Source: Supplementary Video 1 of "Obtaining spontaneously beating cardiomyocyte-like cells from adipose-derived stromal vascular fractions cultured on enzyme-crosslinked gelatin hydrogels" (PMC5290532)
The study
The authors isolate the stromal vascular fraction (SVF), a mixed cell population, from the inguinal fat of Sprague-Dawley rats. They culture it unpassaged for up to two weeks on gelatin crosslinked with microbial transglutaminase, in medium with serum and ascorbic acid and no added cytokines, and test whether cells take on heart-muscle features. Plain culture plastic is the control.

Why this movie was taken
It is one of three movies (1-3) cited together for the behaviour of living SVF cells in culture; this one is most likely on hydrogel, though its caption does not say so. It is a single transmitted-light view from an inverted phase-contrast microscope, with no fluorescent marker. The paper describes elongated, tube-like, sometimes branched cells and small round cells in these cultures. Culture day, frame interval, playback speed and scale are not given for this file; many frames are duplicates.

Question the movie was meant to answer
Do any of the cells show movement or shape change of their own, which cells, and with what timing relative to one another?

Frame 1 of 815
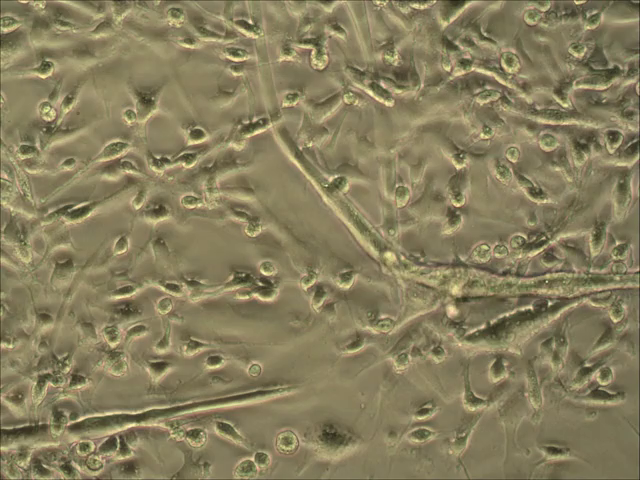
The stromal vascular fraction is the mixed population left when fat cells are removed from adipose tissue: stromal progenitors, endothelial cells, pericytes and blood-derived cells such as macrophages. Here it has sorted into distinct shapes. Many small spindle-shaped or rounded cells, probably stromal and immune cells, sit among thin, spread cells that are barely visible in phase contrast. Among them run a few much larger, thick, tube-like cells. The most prominent bends at a junction where a broad, granular sheet and a thinner process also meet, so it is either one branched cell or several cells in close contact. A wide, wedge-shaped cell lies beside it, and a separate long tube tapers to a free tip in open space.

Such length and girth would fit fused, multinucleate myotubes or muscle-like cells joined end to end, but no nuclei or striations are resolved, so identity stays open. In known muscle cells, a membrane depolarisation raises cytosolic calcium, actin and myosin shorten the cell, and calcium reuptake lets it relax; gap junctions can synchronise cardiac neighbours. The movie asks whether any cell here does this unprompted, and whether connected cells move together. This single frame gives resting-looking anatomy only; it cannot show whether the tubes are relaxed or mid-contraction.

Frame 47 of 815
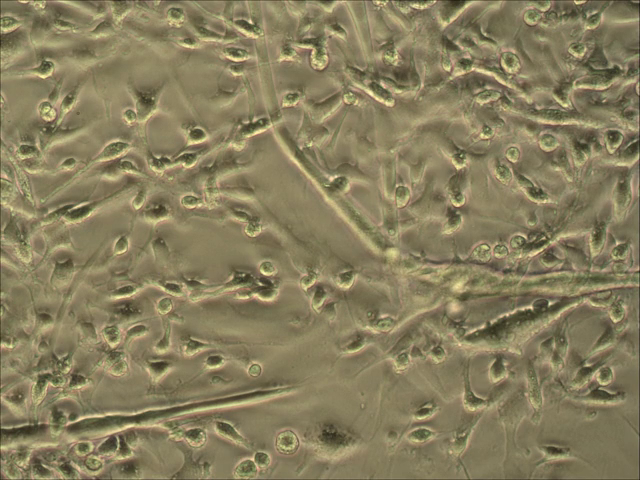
Two of the large tubes change shape by themselves while most cells around them stay put, the first sign of activity within cells here. The branched tube leaves its opening form by frame 15: at the junction its crisp edges give way to a flatter, softer outline, and the bright spots there step into the angle between the arms. Both arms change together, supporting one continuous cell or tightly coupled cells. The separate tapered tube begins to shift at the same step and by frame 35 its thick part is drawn away from the free tip, carrying the small cells that lie on and below it.

Free-lying small cells remain sharp and in place, so neither a focus change nor movement of the whole field explains this; the tubes have changed shape, and probably height. A change in actin–myosin tension would fit, but which form is the tensed one is unknown, so "resting-looking" was premature for the first frame. Only three separate views underlie this interval, each repeated for many frames, so hold length and switching speed cannot be read. Passive pulling by cells outside the view remains possible.

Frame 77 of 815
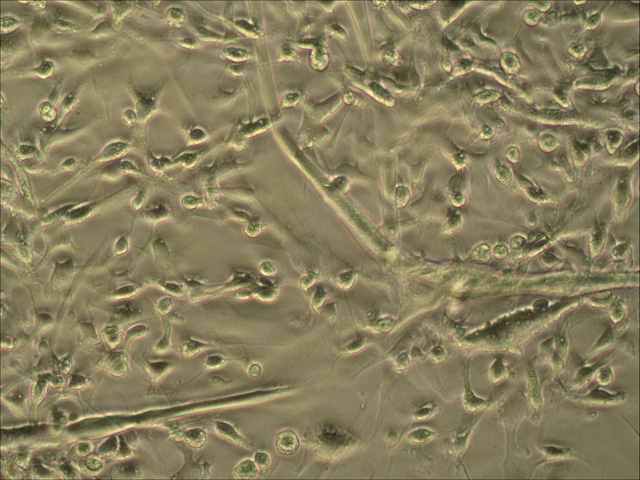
The branched tube reverses its earlier change and then repeats it, so the alteration recurs. By frame 59 it regains crisper borders and a clear fold at the junction, and by 77 it is soft again. Both arms switch together, which strengthens the case for one cell or tightly coupled cells. The tapered tube reverses too: at 59 its thick part has returned toward the tip, and at 77 it is partly drawn back again.

Reversible displacement fits cycles of actin–myosin tension better than crawling or drift. In the soft form the junction's bright spots lie deeper in the angle between the arms, and in the tapered tube the blurrier form is the one displaced toward its thick end. That hints, weakly, that in both tubes the soft form is the pulled one, with the cell thickening or lifting out of focus. The two tubes have so far changed in the same views, which could mean a shared signal or coincidence in so few samples. The wedge-shaped cell and free-lying small cells do not follow, and no rhythm can be read from single repeated views.

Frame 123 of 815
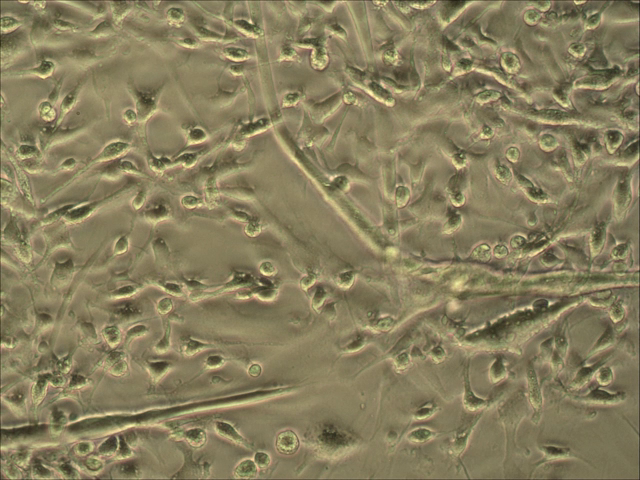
The branched tube makes no full return to its crisp form in this interval but occupies two different soft forms. At frame 93 its outline is slightly firmer, with a more compact bright spot at the junction and a smoother upper border on the broad arm; by 107 the junction has moved further into the angle between the arms, and that form lasts to 123. "Two-state" was therefore too simple. These could be different moments in a smooth cycle of rising and falling actin–myosin tension, caught at separate instants, or truly different levels of sustained tension; the two views cannot tell them apart.

The tapered tube is strongly drawn toward its thick end at 93 and mostly back by 107, and the small cells attached to it ride along. It therefore makes a large excursion while the branched tube makes only a small one, a first hint that the two are not locked together. The wedge-shaped cell and free-lying small cells do not follow. How long the soft phase truly lasts is unknown, because each view is simply repeated.

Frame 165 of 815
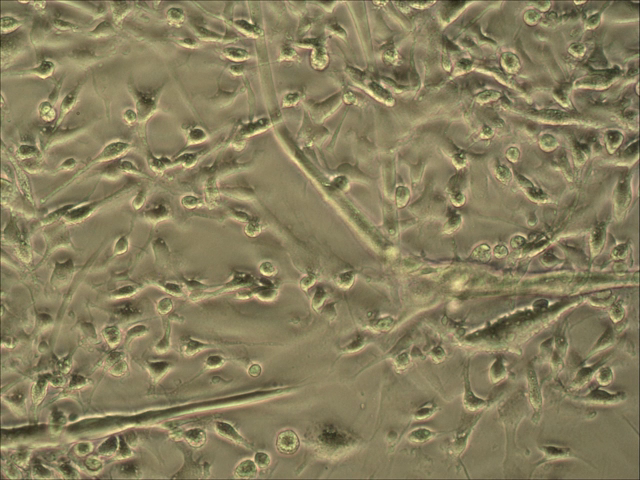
The branched tube switches out of and back to its soft form twice, with differing strength. It is partly crisp at frame 125, soft at 131, fully crisp with clear folds and a granular broad arm from 145, and soft again at 165. The angled arm, broad arm and thin process at the junction change together while the free-lying small cells between them stay sharp, so the activity belongs to this structure. The bright spots step into the angle between the arms in each soft view, so the shape change carries a repeatable pull or recoil.

The tapered tube now breaks step with it. It is relaxed toward its tip at 125 and drawn back at 131, opposite in sharpness to the branched tube as before, but it stays drawn back both when the branched tube is crisp at 145 and when it is soft at 165. Separate calcium sources in the two tubes would explain this. In mouse fat-derived cultures, tube-like beating cells do show spontaneous calcium oscillations [PMC7810870], but calcium is not reported here. The wedge-shaped cell does not follow.

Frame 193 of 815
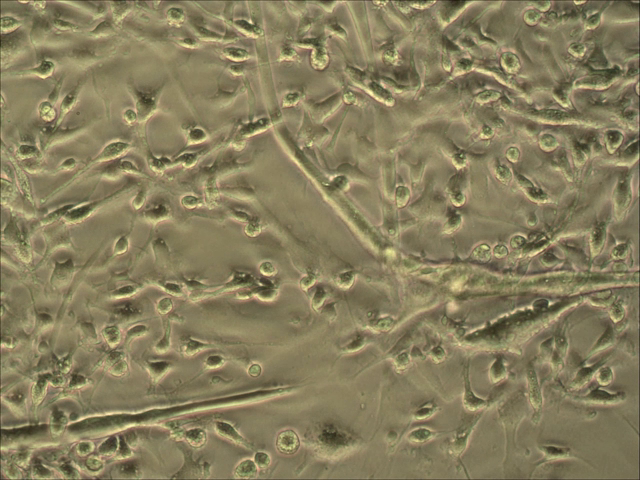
The branched tube stays near its soft form in both views of this interval, but the second, at frame 193, catches it partway back toward the crisp form. Its broad arm has a firmer, more bowed upper border, the bright spot at the junction is more compact, and the spots have eased slightly out of the angle between the arms. That small displacement has the same direction as the larger ones on full returns, so the outline and the position of the junction vary together. It would fit actin–myosin tension that is partly released or just beginning to rise; "soft" covers more than one mechanical state.

The tapered tube makes the larger change: at 193 its thick part moves back toward the free tip, and the cell lying across it becomes a clear oval again. It had been drawn back since before the branched tube last softened, so its release does not follow the branched tube's cycle in any simple way. The wedge-shaped cell and free-lying small cells do not move with either.

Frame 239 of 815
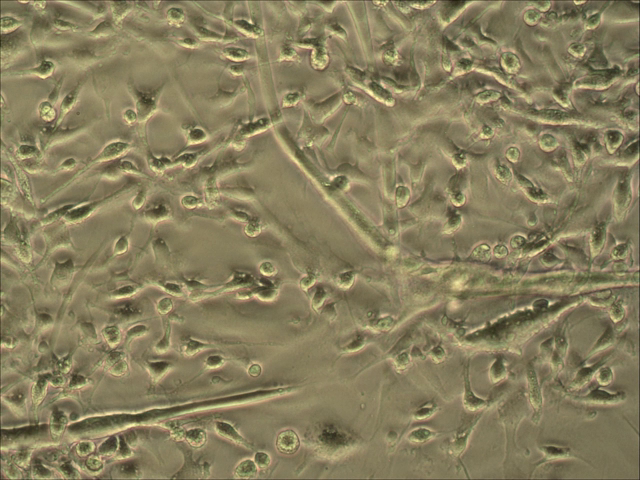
The branched tube makes one small step by frame 213, from its slightly firmer form to a softer one, without returning to the crisp, folded form. The broad arm's upper border is less evenly bowed, the angled arm's lower end is flatter, and the bright spots sit a little deeper in the angle between the arms, where they stay to frame 239. This reverses the partial easing seen at 193 and resembles earlier soft views, so the tube passes repeatedly through similar mechanical states. A modest change in actin–myosin tension would do this, although a complete cycle between the two views could have gone unseen.

The tapered tube stays extended toward its tip in both views, with the cell across it a clear oval. The branched tube is therefore soft here without the tapered tube being drawn back, the reverse of the pairing seen at the start, which argues against one shared beat. The wedge-shaped cell and free-lying small cells stay in place.

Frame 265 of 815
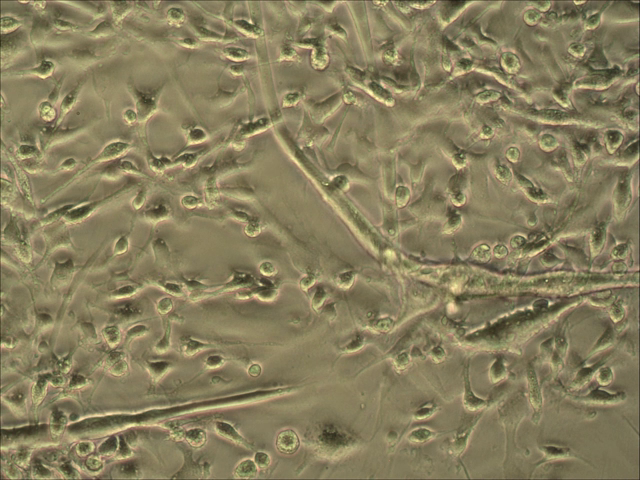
The branched tube returns to its crisp form over three views. It is soft at frame 241, partly firm at 251, with sharper granules and lower border in the broad arm, and crisp at 265, with thin folds where the arms meet. Both arms change together, again pointing to one cell or tightly coupled cells, and the bright spots move out of the angle between the arms as the outline sharpens. The partial form may be a passing moment of a smooth change in actin–myosin tension rather than a level at which the tube stops, since each view is an isolated sample.

The tapered tube acts on its own schedule. It is strongly drawn toward its thick end at 241, dragging attached small cells, is back near its extended position at 251, and stays nearly there at 265. Its swing out and back is complete while the branched tube is still changing, as expected of two separately triggered cells. The wedge-shaped cell and free-lying small cells do not follow either tube.

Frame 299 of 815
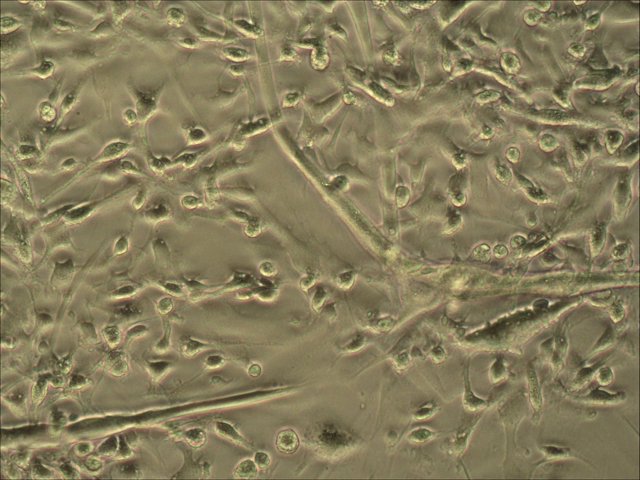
The branched tube goes from crisp back to soft, seen in three views. It keeps sharp folds and a granular broad arm until frame 285, when the broad arm's lower border and the bright spots blur while its upper edge stays fairly distinct; by 299 the upper border is pale and the angled arm's lower end has flattened too. The junction steps into the angle between the arms at 285, as on earlier entries to the soft form. The repeatable direction argues against random drift but does not by itself say which form is contracted. The in-between view fits a graded change of tension caught partway, though the speed of that change is unknown.

The tapered tube is drawn toward its thick end at 285 and remains so at 299. This time it is displaced as the branched tube softens, whereas elsewhere the pairing has been the opposite, so coincidence is likelier than coupling. In mouse fat-derived beating cultures, connected cells contract together [PMC7810870]; these two tubes show no visible connection. The wedge-shaped cell, though close beside the branched tube, does not follow.

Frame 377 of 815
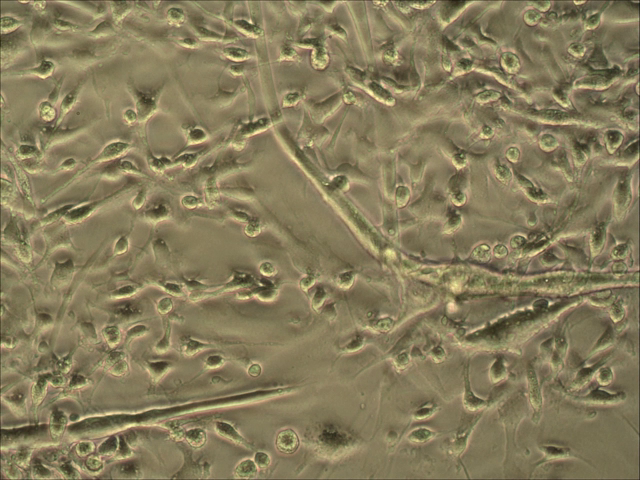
The branched tube is soft in three further views, at frames 313, 327 and 347, then crisp at 361, where it remains to 377. Across the soft views it hardly changes, apart from a slightly more compact spot and a small creep of the junction into the angle between the arms. In the crisp view both arms, the junction folds and the thin process sharpen together, and the bright spots move out of the angle, repeating the direction of earlier returns.

Several successive views all soft suggest that the tube spends more of its time in this form, which would make soft the resting state if contractions are brief. Such frequency is weak evidence, though, when the moments sampled are unknown, and the inward position of the soft junction points the other way. No sarcomere shortening or calcium is visible to decide it.

The tapered tube has returned toward its tip by 313 and stays extended in every view to 377, while the branched tube goes from soft to crisp. It can therefore stay still through a full switch of its neighbour. The wedge-shaped cell and free-lying small cells do not follow.

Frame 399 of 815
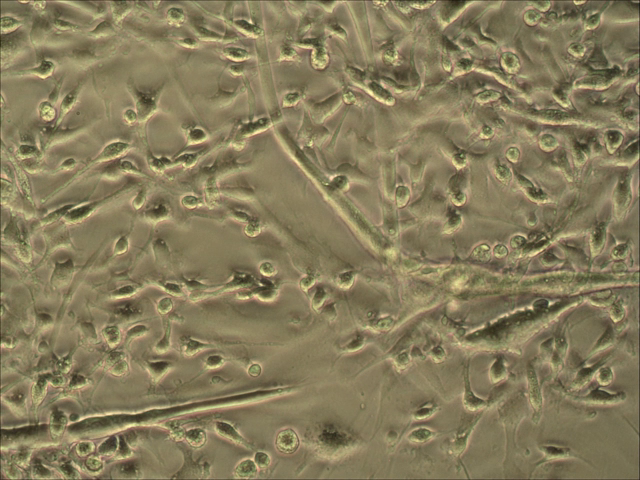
The branched tube makes two soft excursions with a crisp form between them. It is soft at frame 381, fully crisp with sharp folds at 385, and soft again at 399. The bright spots at the junction step into the angle between the arms at 381, return at 385, and step the same way by 399, so displacement and shape change remain locked together.

The soft view at 381 is replaced after only four frames of playback, so the full change from soft to crisp can fit within that gap. This shows the switch can be quick relative to the usual spacing of views, but it does not mean the tube has begun to cycle faster, because the views themselves come at uneven intervals. A quick recovery could be the end of a twitch, with soft as the contracted form, or the start of one from rest.

The tapered tube is drawn toward its thick end in the same brief view at 381 and is extended again at 385 and 399. It shares the first excursion but not the second, so simultaneous movement need not mean a shared trigger. The wedge-shaped cell and free-lying small cells follow neither.

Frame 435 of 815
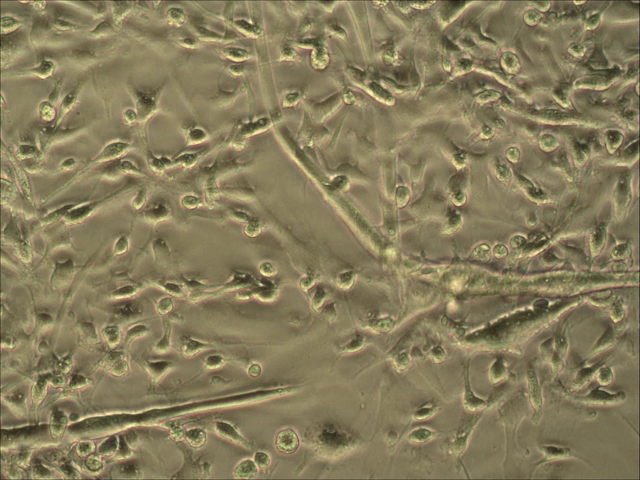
The branched tube makes one more brief excursion from its soft form. It is soft from frame 399, firms partly at 419, with sharper edges and granules in the angled arm and a clearer fold beside the junction, and is soft again, though still a little firm, from 423 to 435. At 419 the upper bright spot moves slightly out of the angle between the arms and then returns, the same direction as on full returns. The later form, with its compact spot and smooth upper border on the broad arm, follows this excursion; it is not the end of an undisturbed settling.

A partial excursion could be a weak contraction or relaxation, or a full cycle caught partway. Graded actin–myosin tension, perhaps following calcium, would produce either, and the single brief view cannot separate them.

The tapered tube is partly drawn toward its thick end at 419 and extended before and after, so both tubes move in this view, unlike in the previous softening. The wedge-shaped cell and free-lying small cells do not follow.

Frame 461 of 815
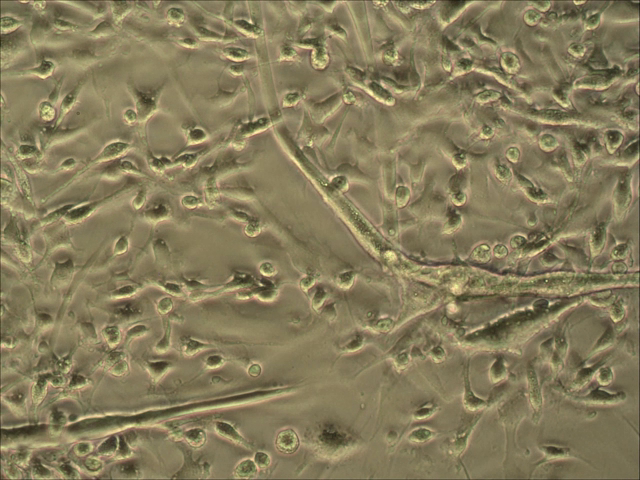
The branched tube passes from a softer form to fully crisp over three views. At frame 437 the angled arm's lower end and the sheet at the junction are more blurred, and the junction lies slightly deeper in the angle between the arms. At 447 the angled arm is firmer, and at 461 both arms, their granules and the junction folds are sharp together, with the bright spots moved out of the angle and toward the thin process. Displacement grows with sharpness across these views, as expected if actin–myosin tension is graded. Whether the tube pauses at the partial form is unknown.

Free-lying small cells nearby stay equally sharp throughout, so the tube has probably changed height or thickness as its pull changed; whether crisp means contracted remains open.

The tapered tube is extended at 437, is drawn strongly toward its thick end at 447, and stays drawn back at 461. It is therefore displaced in the very view where the branched tube is fully crisp, further evidence that the two run independently. The wedge-shaped cell does not follow.

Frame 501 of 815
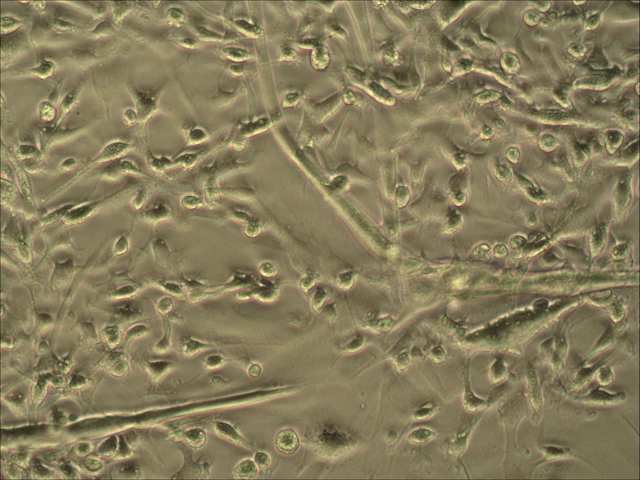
The branched tube leaves its crisp form and is soft in the next view, at frame 481, which lasts to 501. The junction's bright spots step into the angle between the arms, away from the thin process, by about a fifth of a small round cell's diameter. Displacement is greatest at the junction and fades along both arms: the small rounded cell attached to the angled arm moves only about a quarter as far, and the outer end of the broad arm barely moves. A bent tube held at its far ends would behave this way, straightening as it tightens, and that would make soft the contracted form. Release of a pull by the thin sheet below the junction could look alike. How fast the change occurred, and how long it was held, cannot be read from two views.

The tapered tube stays drawn toward its thick end throughout, while the branched tube makes one of its largest switches. The activity of one therefore does not require the other to change. The wedge-shaped cell and free-lying small cells do not follow.

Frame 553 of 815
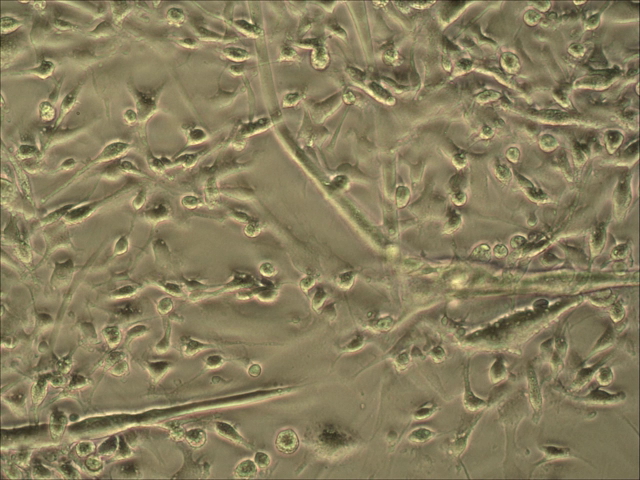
The branched tube firms partly at frame 505, is fully crisp at 519, and is soft again at 533 and, a little deeper into the angle between its arms, at 553. At 505 the junction has already moved slightly out of the angle, goes further at 519, and steps back by 533. Displacement therefore grows with shape change, which supports graded actin–myosin tension over a focus effect alone.

At 519 both arms and the triangular sheet between them sharpen together, and the sheet shows concave edges, as a web held between anchored points would. This strengthens the case for one continuous or tightly joined structure. The two soft views differ in position, so the soft form is not one fixed end point.

The tapered tube is drawn toward its thick end at 505, partly back at 519 and extended by 533 and 553. The wedge-shaped cell does not move with either tube, but a pale rounded body is starting to show inside its dark central part. It could be a vacuole, a lipid droplet, engulfed material or a surface bleb. Free-lying small cells stay in place.

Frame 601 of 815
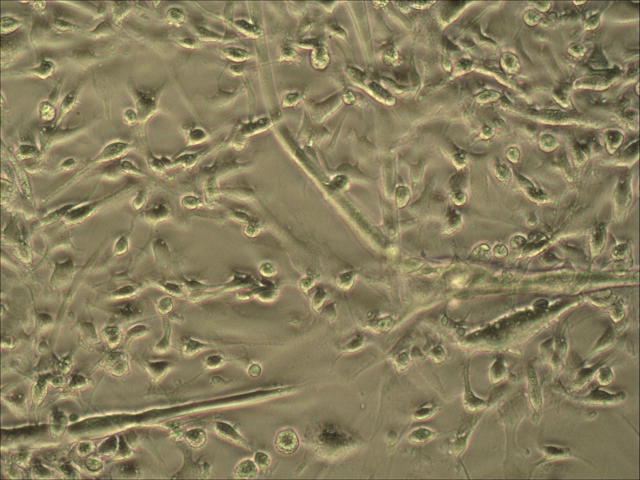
The branched tube is soft until it turns crisp at frame 581, and is soft again at 601, one more switch out and back. The junction shows the geometry of the pull. In the crisp form the bright spots move out of the bend, across the broad arm and toward the thin lower sheet; in the soft form they step back into the angle between the two arms.

That inward step is what two shortening arms anchored at their far ends would produce, and a tightening tube could also lift off the substrate and blur. This tilts me toward soft as the contracted form and away from my frame 377 reading of soft as rest. A pull by the lower sheet could still produce the crisp form, and the length of each hold cannot be used, because every view is repeated.

The tapered tube is drawn strongly toward its thick end at 581, exactly when the branched tube is crisp, and extended at 601 when it is soft. By my reading one tube is then tensed while the other is released, so they share no beat. In the wedge-shaped cell the pale rounded body has become distinct; free-lying small cells stay in place.

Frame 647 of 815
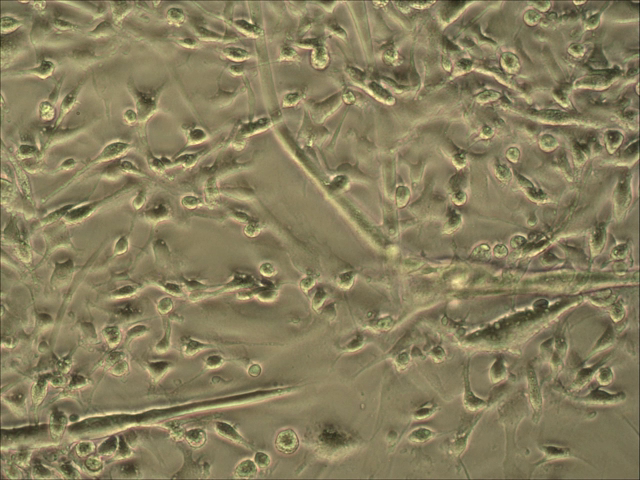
The branched tube is soft in three successive views, at frames 601, 615 and 629, with no crisp form among them. The junction stays in the angle between the arms and shifts only slightly: a little outward at 615 and back at 629, when the broad arm's lower border near the junction also becomes straighter and more distinct. These small differences resemble those between earlier soft views.

If soft is the contracted form, as I leaned at frame 601, repeated soft views would mean sustained tension or contractions frequent enough to be caught each time. If soft is rest, low calcium and passive elastic balance would be enough. The second account is simpler, but the inward geometry still favours the first, and a crisp form between views could have been missed.

The tapered tube is extended in all three views, so this is a quiet stretch for both tubes as far as sampled. The pale rounded body in the wedge-shaped cell goes on enlarging, a slow process unrelated to the tubes' cycles. Free-lying small cells stay in place.

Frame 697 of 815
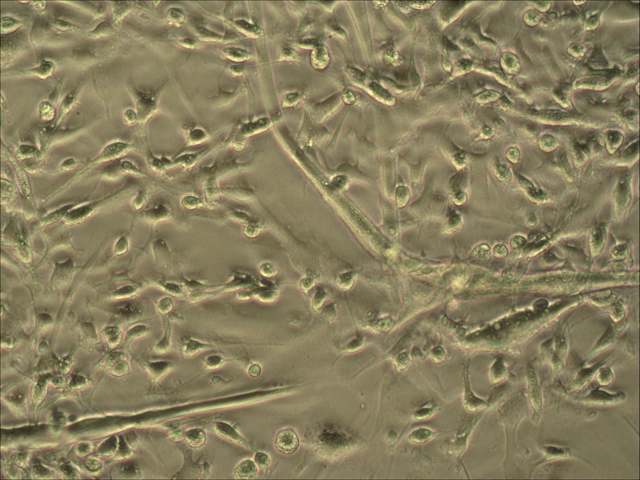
The branched tube alternates between firm and soft forms without reaching its sharpest, most folded one in any view. At frame 649 the angled arm's edges are firm and the broad arm's upper border is dark and smoothly bowed; at 663 it is soft; at 677 it is firm again; and from 697 the arm stays granular while the junction spot spreads and the borders pale. The bright spots move out of the bend in each firm view and back in the soft one, so displacement still accompanies shape.

The bowed form with a compact spot, which I had read as late settling, thus appears and vanishes between consecutive views. It is better taken as one point in a reversible, graded cycle of tension. Weaker contractions and different moments within full ones would look the same.

The tapered tube is extended at 649, drawn toward its thick end at 663, and stays drawn back at 677 and 697, through one firm and two softer forms of its neighbour. That again shows independent timing. The wedge-shaped cell does not move with them, though the rounded body inside it is larger; free-lying small cells stay in place.

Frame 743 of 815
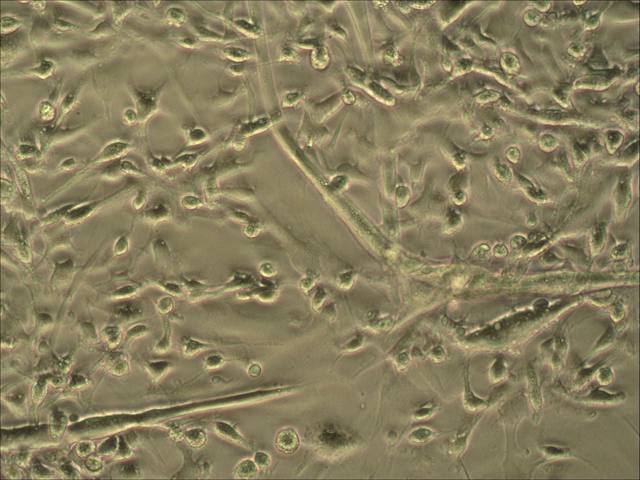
The tapered tube makes the main change of this interval while the branched tube alters little. Still drawn toward its thick end through frame 721, it moves back toward its free tip by 725: its thick part shifts along the tube and the small cell lying across it becomes a clear oval again, as in its earlier extended views. Cells attached along its flank ride with it, while small cells lying free keep their place and sharpness. The tip itself hardly moves, so the tip is probably anchored while the pull acts in the thick part or beyond the view.

The displacement runs along the tube's long axis, as in tube-like beating cells from mouse fat [PMC7810870], and reverses cleanly, which fits actin–myosin shortening and release better than crawling. The extended form would then be the released one, a likely reading that nothing here proves.

The branched tube stays near its soft form across this step, so the tapered tube does not need a switch there to change. A second, smaller pale body is appearing near the lower edge of the wedge-shaped cell.

